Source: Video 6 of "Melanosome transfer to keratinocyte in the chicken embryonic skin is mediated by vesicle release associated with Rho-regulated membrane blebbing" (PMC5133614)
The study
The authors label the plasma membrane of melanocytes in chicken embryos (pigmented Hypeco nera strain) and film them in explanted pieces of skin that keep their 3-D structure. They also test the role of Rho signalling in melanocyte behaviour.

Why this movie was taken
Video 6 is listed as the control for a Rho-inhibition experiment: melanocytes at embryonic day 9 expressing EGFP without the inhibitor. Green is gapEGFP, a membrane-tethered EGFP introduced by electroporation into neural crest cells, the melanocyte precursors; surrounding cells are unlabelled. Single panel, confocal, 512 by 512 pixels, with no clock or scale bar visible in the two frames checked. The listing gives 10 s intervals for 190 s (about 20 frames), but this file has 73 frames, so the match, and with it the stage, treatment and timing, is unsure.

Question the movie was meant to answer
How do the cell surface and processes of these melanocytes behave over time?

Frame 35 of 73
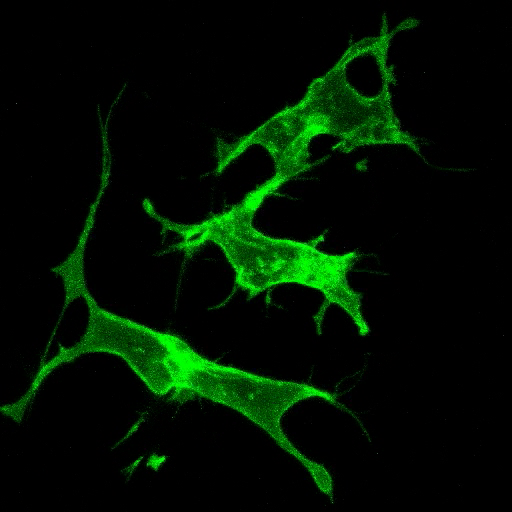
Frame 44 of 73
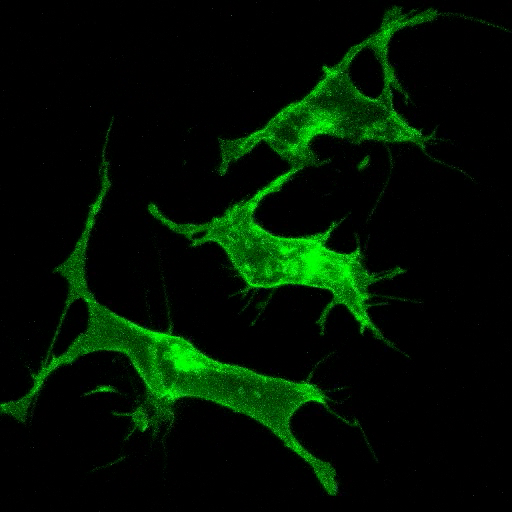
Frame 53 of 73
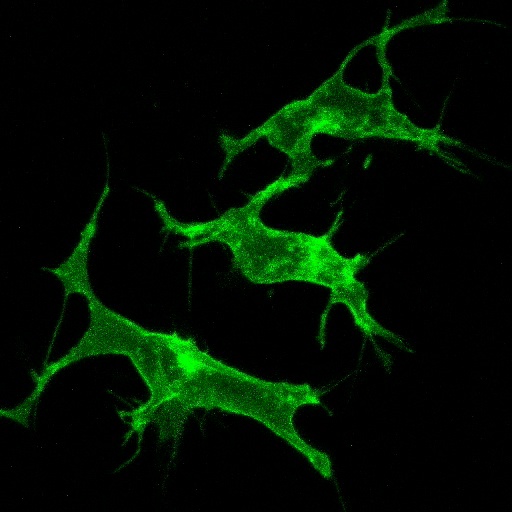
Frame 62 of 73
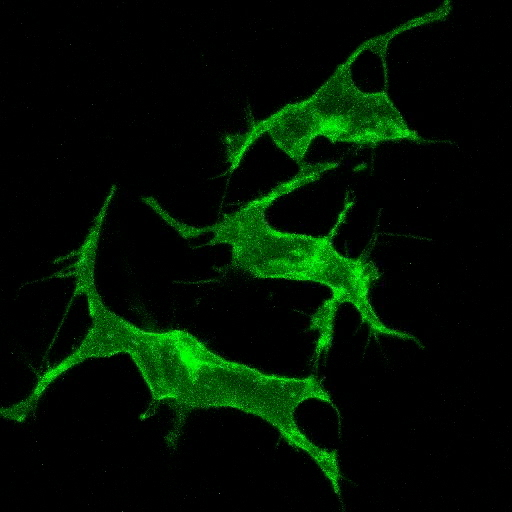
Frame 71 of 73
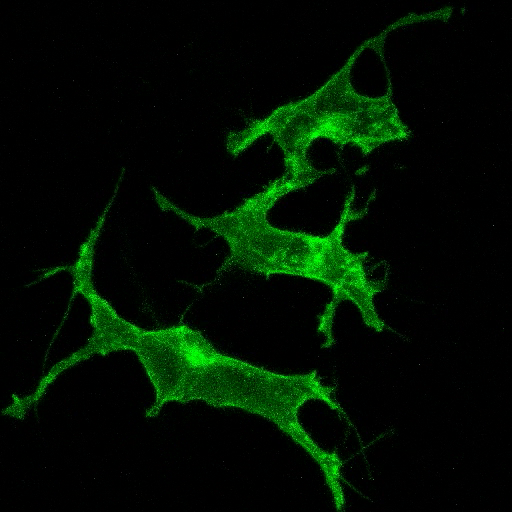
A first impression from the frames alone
A retracting filopodium appears to leave an immobile membrane spot behind. At frames 46 to 48 the middle cell has a long underside filopodium with a small swelling partway along it. By frame 50 only a stub with a knot remains. From frame 52 to about 62 a small, faint gapEGFP spot sits alone below the now smooth cell edge, close to where the knot was, and hardly moves while the edge changes. This would be the leaving of membrane caught as it happens, which the notes missed. From established knowledge, cells can leave membrane on retraction fibres (migrasome-like) and melanocytes can release membrane-bound packets. Inference: the swelling was anchored to matrix or a neighbour and broke off. Alternatively, a link persists that is too thin, too dim or too deep to see.

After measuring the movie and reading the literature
Retracting melanocyte thread may leave membrane behind
In embryonic chicken skin, a young pigment-cell precursor pulled in one thin filopodium with a swelling near its base, and a micrometre-sized spot of membrane stayed beside the cell for about three minutes with no visible link; whether it was truly cut free could not be tested, and it was seen once.

Young pigment cells explore the skin with filopodia; the question is whether one leaves part of itself behind when it withdraws. What would settle it, a deep z-stack and a marker, is not available, so detachment is inferred. The case is one event in one cell.

The file is not the E9 control its number suggests. Fig 2c shows the same cells and labels them E7, which makes this the seven-plane projection described as Video 2. Matching Fig 2d by eye to the enlarged-tip movie supports 15 s per frame.

The event is real. A knob at the underside of the middle cell becomes a swelling on a filopodium about 10 um long at frames 47-48. By frame 50 only a stub and knob remain, and at 51 the spot is alone. It stays for 13 frames, about three minutes, with 1.9 px rms scatter in the camera frame. Both cells meanwhile shift, so relative to them it moves about 5 px, 0.7 um. A first test hinted at a weak bridge in 8 of 13 frames; allowing for the spot's own blur, no excess remains, while the same test detects the true neck at 49 and 50.

"Immobile" also ends at frame 63. The spot blurs, and a fainter one appears farther out until about frame 70, moving parallel to the former filopodium. The line coincides in camera coordinates but is offset 3-6 px after drift correction, and it was noticed after the fact.

Scission is the better reading, at about 55%. A tether outside the slab stays at about 35%: the projection is only a few micrometres deep, 97 of 136 isolated tracks last a single frame, and the spot dims faster than the cell bleaches. Of about 35 apparent detachments in the movie, this is the only new compact spot that persists. No repeat was verified in 0 of 5 other movies. Isolated dots exist before the event, so chance overlap is possible.

The paper reports vesicles pinched from blebs from E10 and plots almost no releasing cells at E7; it does not mention this event. The act is known: zebrafish xanthophore-lineage projections leave vesicles when they retract, cultured chick neural crest cells leave migrasome-like bodies, and filopodia of many cells shed vesicles. What is left as new is one probable instance at an early stage. A z-stack at E7 with a tetraspanin or melanosome marker would decide whether the spot is free and what it carries.

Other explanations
1. Still tethered by a process outside the slab or too dim to see (about 35%). For: most isolated pieces here are transient (97 of 136 tracks last one frame), as expected of filopodia crossing the slab; the spot fades; the late run is at roughly filopodial tip speed (inference from Fig 2d). Against: no in-slab link, and the spot does not follow the cell.
2. A separate vesicle or process overlying the filopodium (about 8%). For: isolated dots exist from frame 1, one near (164,162) for 14 frames. Against: the knob is continuous with the stub at frame 50 and the spot appears next frame at the same place.
3. Noise, compression, gain change or splice (about 2%). Against: z up to 139, 13 frames, no brightness step at 50-51; frame 61 does show compression blocks.

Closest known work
Nearest: PMC4764569 (opened): zebrafish xanthophore-lineage projections carry membrane vesicles that are often left behind when the projection retracts or fragments. Same act in living skin; differs in species, cell type, tip vesicles and much longer projections.
PMC9270958 (opened): cultured chick cranial neural crest leaves retraction fibres and 0.3-2 um bodies positive for migrasome markers. Same lineage type and size; differs in 2-D culture, cranial cells, markers.
PMC5133614 (source, opened): vesicles pinched from blebs at E10-E12; differs in stage and in coming from blebs.
PMC8448080 (opened; review): filopodia and retraction fibres of many cells, melanocytes included, shed vesicles.
PMC11081009, PMC11473597 (abstracts only): migrasomes on retraction fibres.
Left as new: one probable instance in an E7 chick melanocyte precursor in explanted skin.

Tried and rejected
The first gap test suggested a weak link in 8 of 13 frames; modelling the spot's own blur removed the excess. The simple tracker lost the spot after 63; rows 64-73 of a check are not used. The close match of the late track to the old filopodium weakened to a 3-6 px parallel offset after drift correction and was noticed after the fact, so it is not evidence of sameness. Counts in s2 and s9 changed strongly with threshold and were not used as repeats. Migrasome and melanosome-packet identities are untested: no marker and no brightfield in this file.

